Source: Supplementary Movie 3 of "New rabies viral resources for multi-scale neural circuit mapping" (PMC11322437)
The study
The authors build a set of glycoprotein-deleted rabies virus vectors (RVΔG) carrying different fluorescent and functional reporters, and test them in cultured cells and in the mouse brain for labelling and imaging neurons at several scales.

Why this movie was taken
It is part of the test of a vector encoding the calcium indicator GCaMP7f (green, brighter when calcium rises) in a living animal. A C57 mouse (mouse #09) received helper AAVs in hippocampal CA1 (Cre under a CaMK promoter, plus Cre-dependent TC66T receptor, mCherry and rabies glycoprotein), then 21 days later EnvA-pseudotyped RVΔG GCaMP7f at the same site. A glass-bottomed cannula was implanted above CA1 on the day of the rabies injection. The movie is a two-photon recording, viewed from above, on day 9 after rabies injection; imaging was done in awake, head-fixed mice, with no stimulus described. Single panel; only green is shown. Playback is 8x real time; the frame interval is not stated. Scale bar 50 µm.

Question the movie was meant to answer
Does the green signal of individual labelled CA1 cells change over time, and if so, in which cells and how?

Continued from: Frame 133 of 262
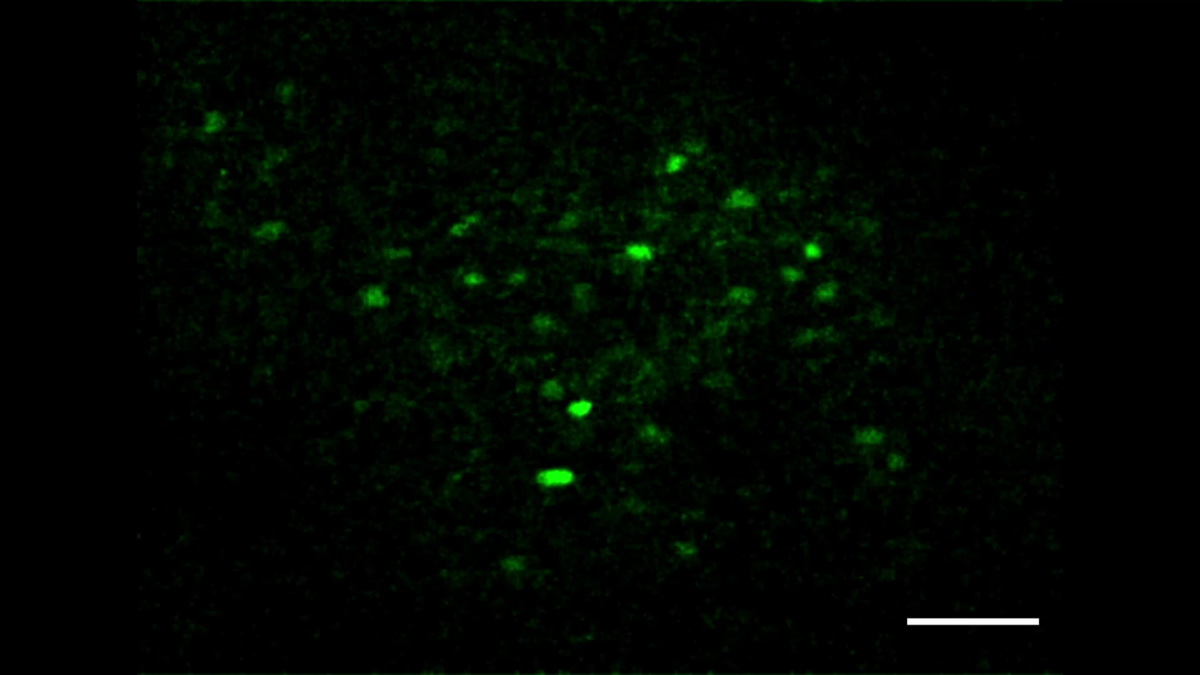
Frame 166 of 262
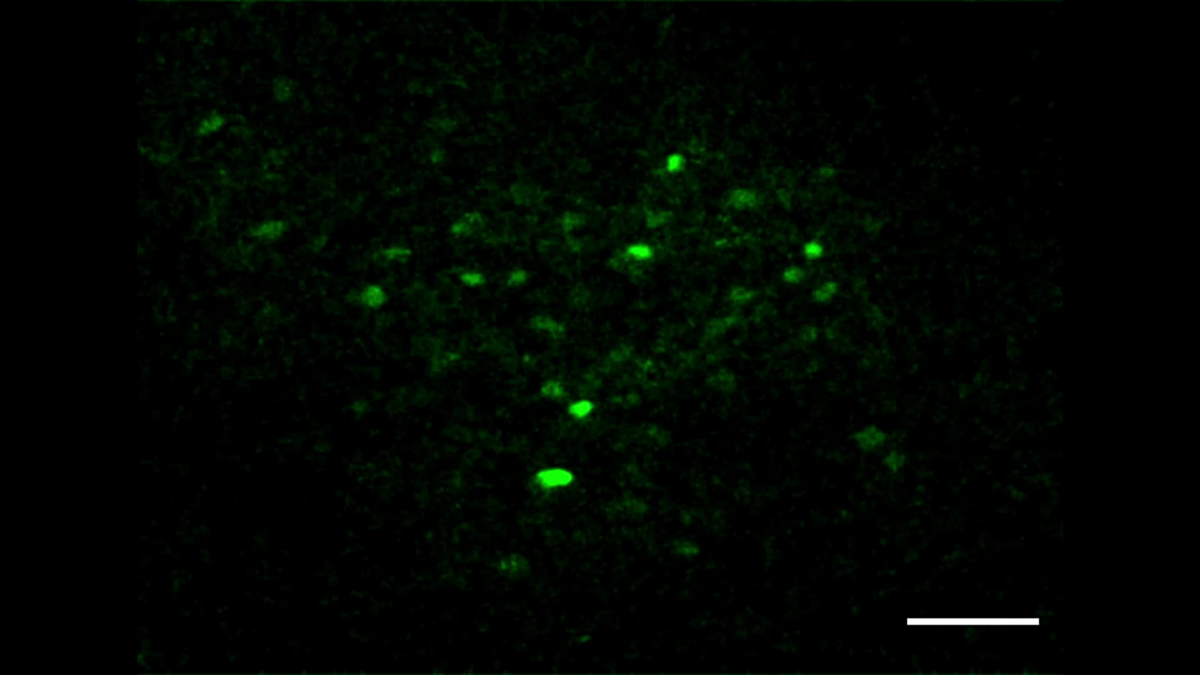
Labelled neurons in this quieter interval probably fire in small, separate bouts. A soma beside the bright one near the top of the group more than triples within one frame, near frame 141, then decays over about seven frames with a small renewed rise, as a burst of spikes followed by clearance would. A soma on the group's left rises and fades at about the same time. The bright elongated soma below the centre climbs slowly by about a quarter to its highest level so far, while its compact neighbour holds, so the gain probably reflects calcium in that cell; much of it is now at the display limit.

Near mid-interval, in one frame, a soma just beyond the steadily bright one, a ring-shaped one farther right, the soma near the top and a far-left cell brighten together, and most have lost much of it a frame later. Common input could do this, but many otherwise steady cells lift slightly as well, so a depth or brightness change may contribute. The ring suggests that cell still keeps sensor out of its nucleus.

The lowest neuron that dimmed earlier stays faint, consistent with a return toward baseline. The steadily bright soma still does not fall, which leaves its high signal unexplained.

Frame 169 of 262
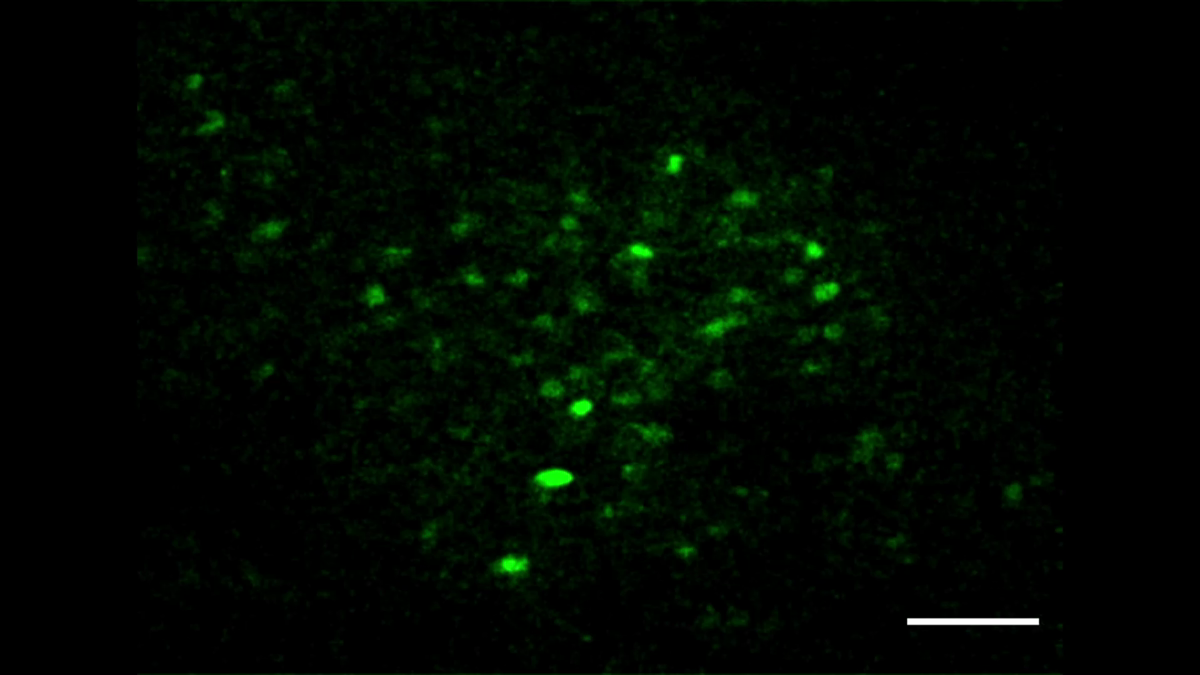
The lowest neuron, faint since its earlier decline, probably fires again: its soma brightens in steps over two frames and stays high, while the bright elongated soma just above it holds its level and position. This return of signal suggests that the infected cell had cleared its calcium and kept its ability to respond, so its faintness was a pause and not a lasting silence. The staircase fits repeated spiking that adds calcium faster than pumps remove it.

A right-margin soma rises faster, within one frame, with a dim centre, then dims slightly but stays raised. The elongated profile beside the middle of the group follows a frame later. These staggered starts favour separate activity.

A depth shift probably contributes too. The upper far-left soma and a faint streak toward the small bright right-margin soma reappear, as they did during the earlier movement, and a distant cell at the lower right emerges. The late gain among dim cells is therefore weak evidence for shared input.

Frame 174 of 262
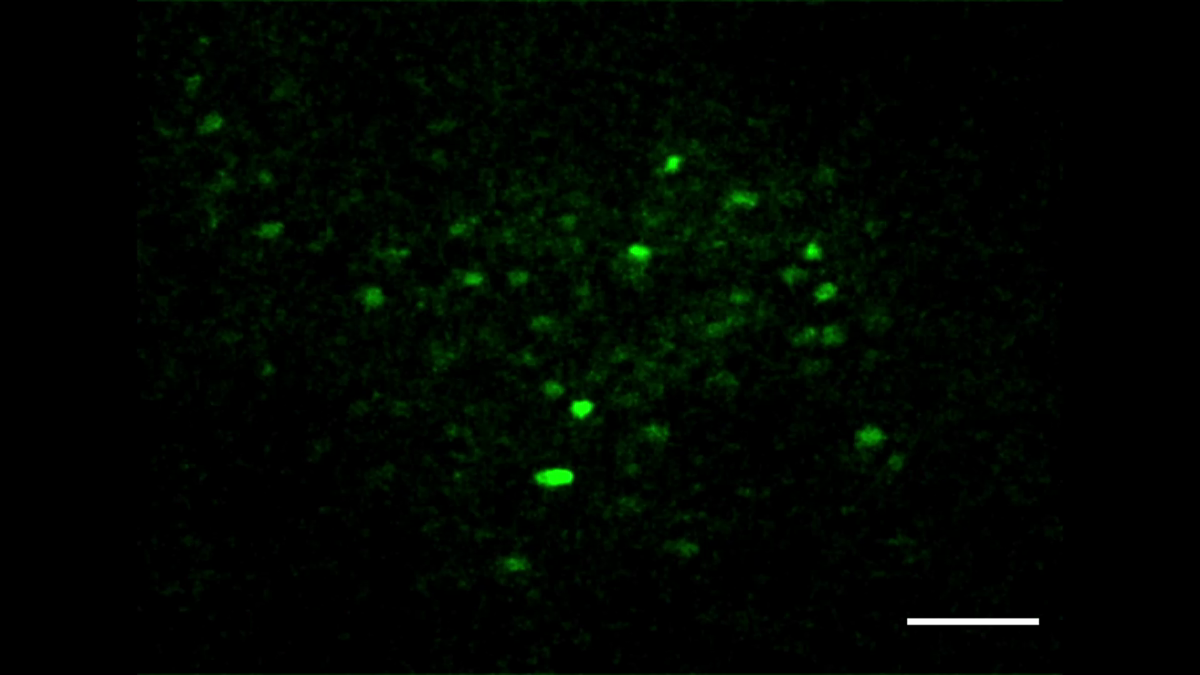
The lowest neuron probably clears much of its calcium: its soma loses about a fifth in the first frame, then fades in steps to a third of its peak, while the bright elongated soma above it and the steadily bright one keep their level. The decline resembles its earlier ones, so the cell still seems able to lower its calcium after each response, and its last rise was not the start of a lasting overload.

As it falls, other neurons rise. A soma apart from the group, at its lower right, goes from a faint patch to a clear body within one frame, then dims slowly, as expected for spike-driven calcium entry followed by slower clearance. In that same frame the elongated neuron right of centre recovers from a dip, and the right-margin soma, one below it, one near the top and dim cells low in the group also brighten, while steady somata hardly change. Shared input is therefore the better explanation for this first overlap. Displaced edge lines appear one frame later, so movement may affect what follows, and the distant lower-right cell and upper far-left soma have weakened by the end.

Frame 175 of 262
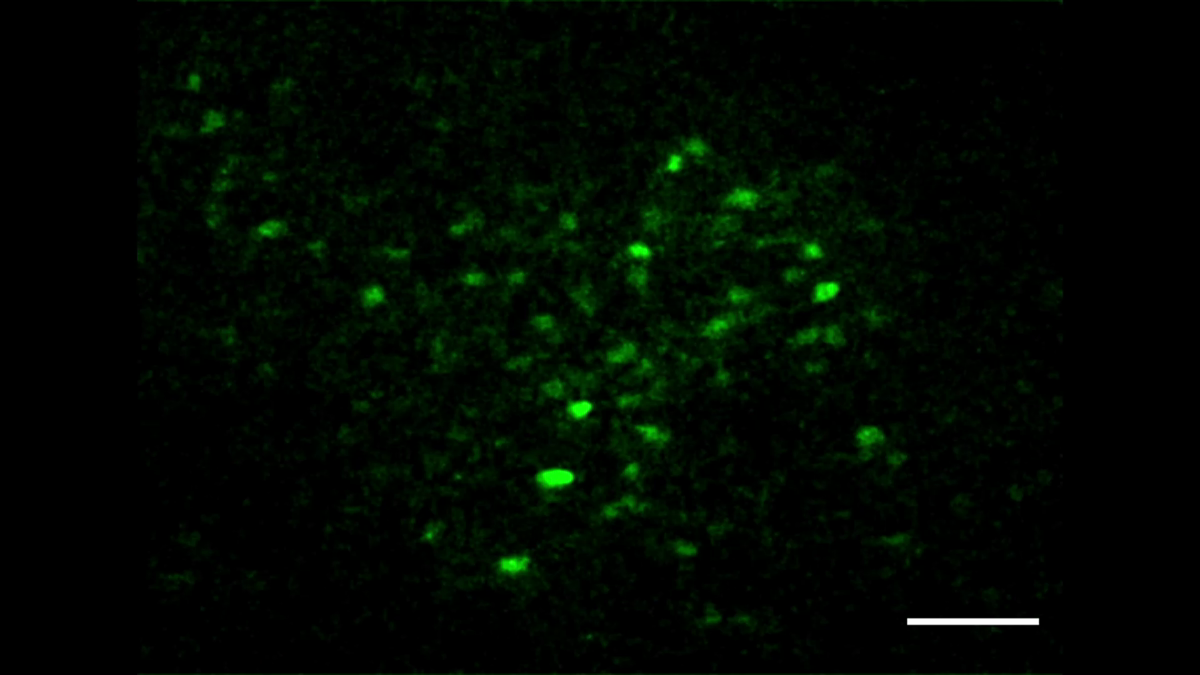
Many labelled neurons gain signal within this single frame, probably in large part through a shared calcium rise. Several dim somata between the middle and lower parts of the group sharpen from haze, the dim-centred right-margin soma brightens by about three quarters, and a soma beside the bright one near the top of the group nearly triples. Common excitatory input could drive such a synchronous burst; in other work about 40% of CA1 pyramidal neurons can fire together in brief windows, at rest or while running [PMC12517686].

The brightest somata, the one near the top and the small bright one at the right margin keep their level, and no displaced edge lines appear, unlike the earlier movement, when cells of this kind lost signal. A depth change still may contribute: the thin neurite leading to the small bright right-margin soma returns, as it did then, and some other dim steady profiles lift slightly.

The lowest neuron brightens more than twofold in the same frame, so it is probably drawn into the event and firing again before it had fully cleared its calcium.

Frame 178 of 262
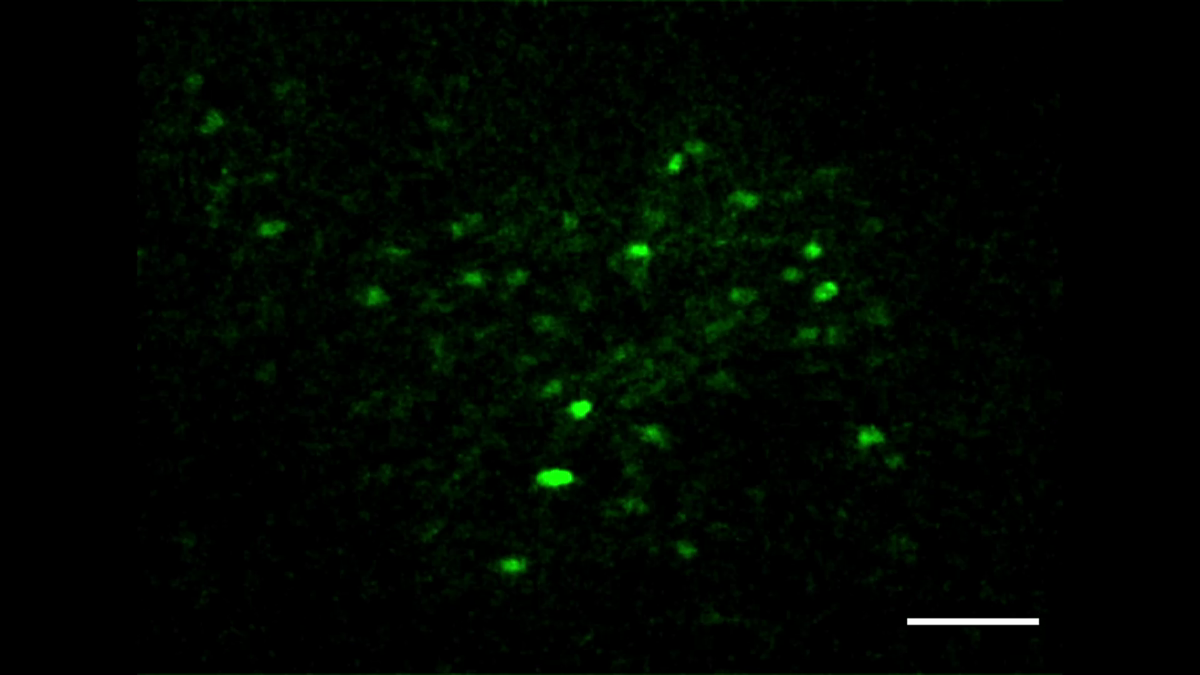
Many labelled neurons probably fall, rise and fall again in calcium together, frame by frame. Dim neurons fade, return one frame later and fade once more, and the dim haze around them follows. Over the second rise and fall, steady somata change no more than in quiet stretches and no displaced edge lines appear, whereas the earlier movement disturbed those same cells clearly. Repeated population bursts with clearance between them therefore fit better than the whole brain bobbing through focus, though a brief depth change too small to alter the steady cells remains possible. Without a stated frame interval, the speed of these falls cannot be compared with that of the sensor.

The larger right-margin soma looks compact at its brightest and ring-like when it dims. The plane could be crossing its nucleus, but at the peak its signal reaches the display limit, which would hide a dim centre.

The isolated lower-right soma brightens strongly in the second rise. The elongated neuron right of centre loses nearly all its gain each time, while the soma near the top and the lowest neuron keep part of theirs, as expected if calcium is cleared at different rates or if some cells keep firing. The two brightest somata hold steady.

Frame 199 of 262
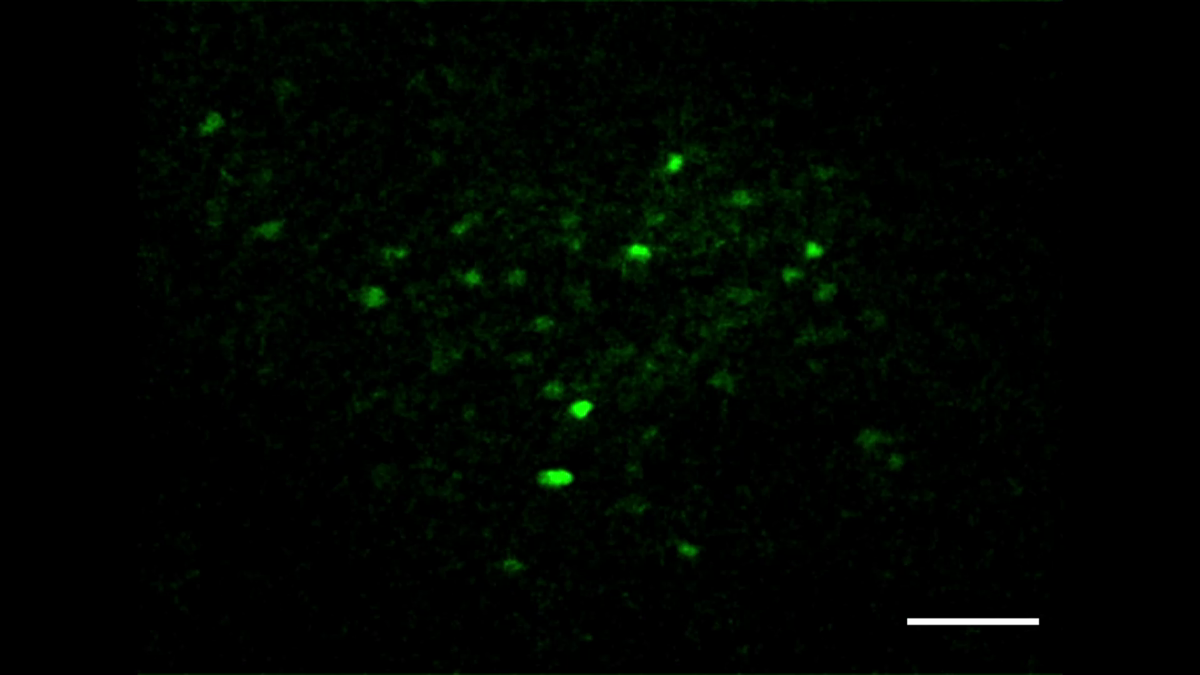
Several labelled neurons probably stop firing and clear their calcium, leaving the network quieter. The isolated lower-right soma loses most of its signal first, while the lowest neuron fades in steps to a faint body. The larger right-margin soma holds briefly, then declines over about eight frames; a dim pair just below it is the last to go. The soma beside the bright one near the top also fades over several frames, like the others. Most stay low in the views that follow, unlike the earlier flicker, although the central soma brightens briefly near frame 194.

The staggered falls favour calcium removal within individual cells. Two smaller somata next to the fading right-margin one stay visible, as does a low soma not far from the lowest neuron, so uniform dimming or bleaching is unlikely, and nothing shows a lasting displacement of the tissue.

The bright elongated soma, at its highest level until now, also begins a slow decline in the second half, so its long high signal is probably not just abundant sensor. The steadily bright compact soma keeps its level while so many neighbours fall quiet, so abundant sensor or high resting calcium becomes somewhat more likely there than firing driven by shared input.

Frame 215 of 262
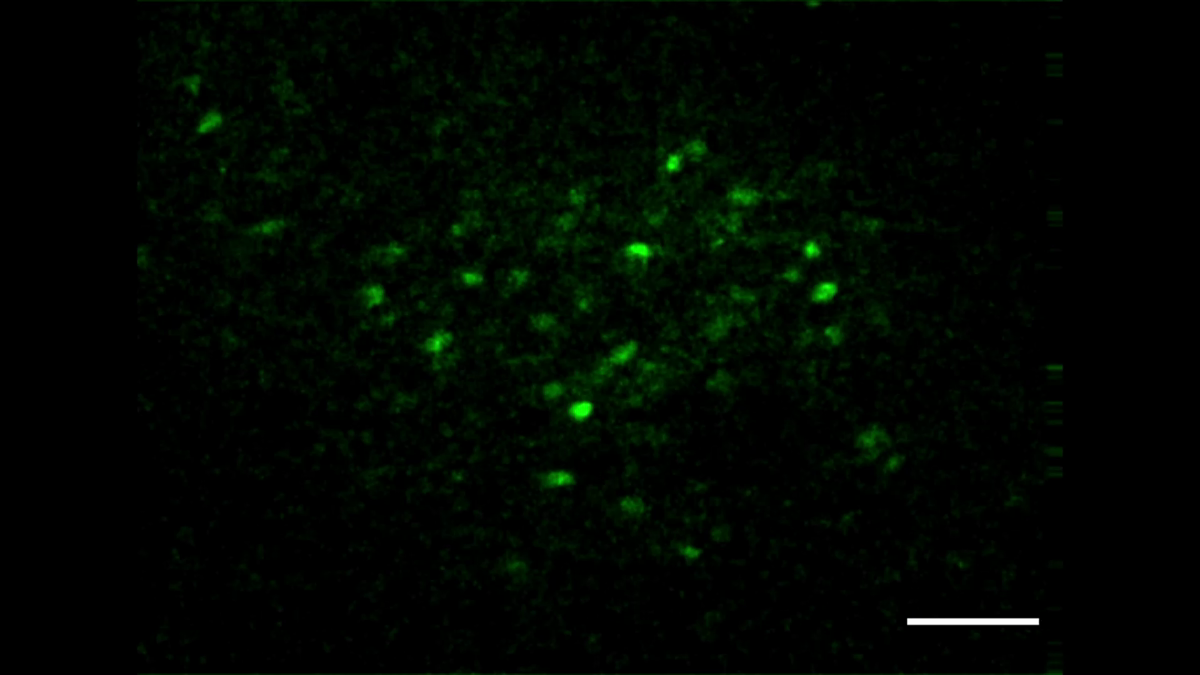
The bright elongated soma below the steadily bright cell probably clears calcium that it had held high. Having begun to dim in the previous interval, it now loses about half its remaining signal, smoothly, while its compact neighbour changes by less than a tenth, so its earlier brightness was not just abundant sensor. A slow local tilt remains possible but would have to spare the neighbour.

The larger right-margin soma fires at least three times. It doubles within one frame and falls back at once, rises higher a few frames later and decays, then peaks highest one frame before the end. A soma low on the group's left side flickers once, then emerges and strengthens. The elongated cell just above the steadily bright soma appears, fades and returns twice, probably as short bouts.

The last peak is shared: the right-margin soma, the elongated cells, and the companion near the top of the group, which triples, brighten in one frame while steady somata do not. Displaced edge lines and the clearest view of the upper far-left soma come at the end, so movement affects the final view more than the rise before it. In this interval as in earlier ones, a shared rise and a movement fall close together, perhaps because one brain state drives both. The steadily bright soma still does not fall.

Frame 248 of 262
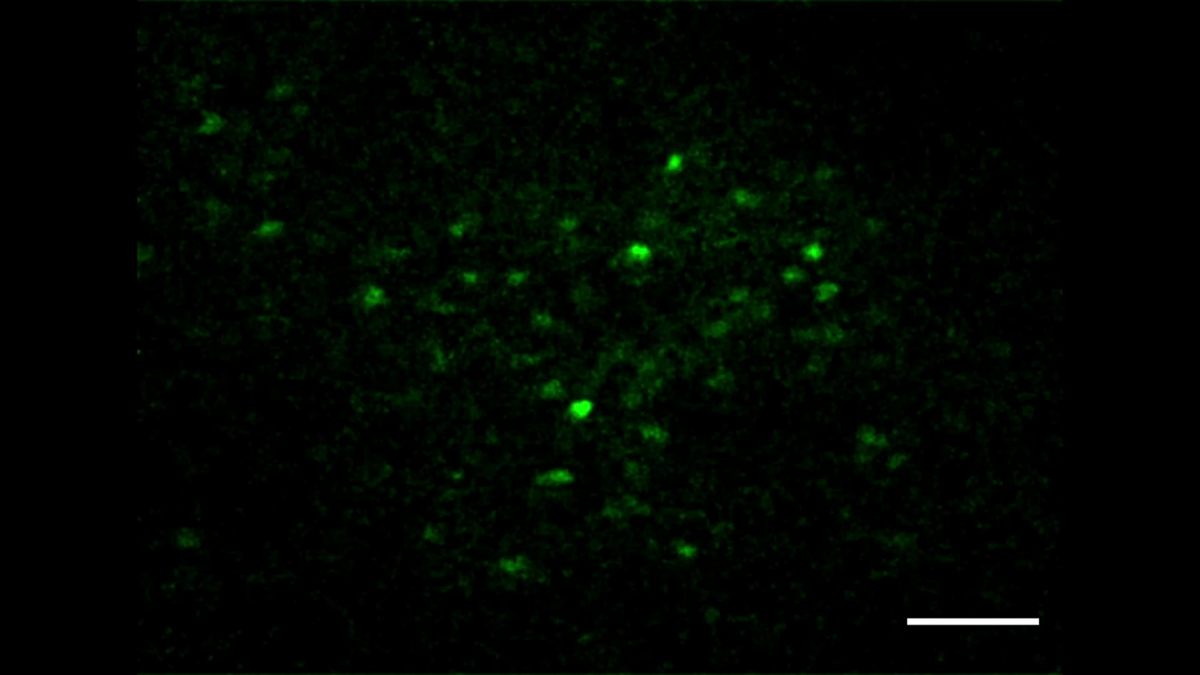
Two labelled neurons probably stop firing and clear calcium. The larger right-margin soma loses most of its signal within six frames and stays low, then more than doubles in one frame, near frame 246, and has lost much of that by the end. The soma low on the group's left side, which had just emerged, fades over about eleven frames and does not return. The tissue is still displaced in the first two frames, which may add to their early loss but cannot explain the smooth decline after it.

Others fire briefly. A soma low in the group, to the right of the elongated one, brightens for a few frames and fades. The isolated lower-right soma doubles near frame 232 and decays over about six frames. The companion near the top of the group triples in one frame, near frame 237, and then decays over about six, with no displaced edge lines; this sharp rise and slow fall is the form of a calcium transient. The elongated cell above the steadily bright soma flickers repeatedly, once in that same frame.

A faint soma at the far lower left, beside the site of the early transient there, emerges gradually and is clearest near the end. The elongated soma stays dim. The steadily bright soma dips by about a fifth for two frames and recovers; other steady cells dip too, so this is probably focus, and its high signal remains unexplained.

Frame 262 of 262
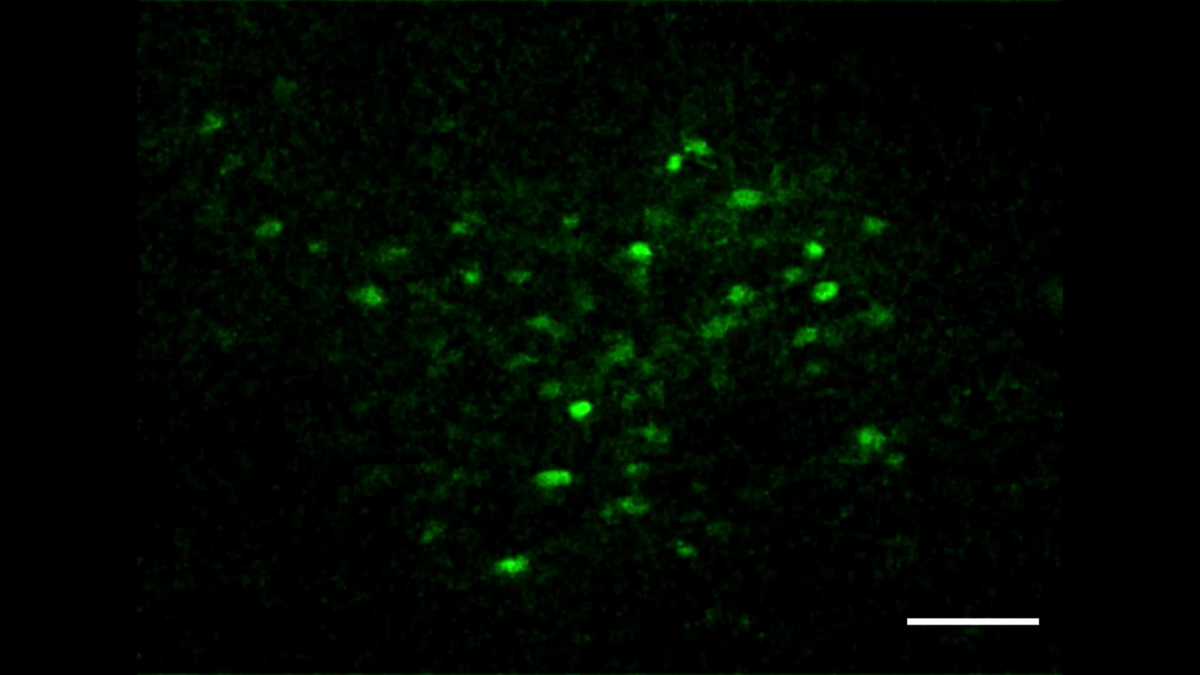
The lowest labelled neuron probably fires in several bursts. It rises modestly twice in the first half, jumps near frame 257 to twice its level one frame earlier, declines partway, and reaches its highest level of the interval in the last frame. The elongated cell above it recovers slowly, then jumps at the end, while the steadily bright soma hardly changes.

The elongated cell above the steadily bright soma flares near frame 255 and fades before the companion near the top returns, as a separate brief burst would. A soma on the group's left also rises and fades early, and the faint soma at the far lower left is lost.

Two rises are shared. Near frame 257, and more widely in the last frame, the larger right-margin soma, several dim cells, the companion and the lowest neuron brighten together; the isolated lower-right soma joins only in the last frame. So many cells in one frame fit shared input, but displaced edge lines show some movement at both moments, and no later frame shows the decay that would help confirm calcium.

At day nine, some infected neurons therefore show repeated, independent rises and falls consistent with working calcium handling, and many also brighten together. The steadily bright soma never clearly falls, so its cause remains unresolved.

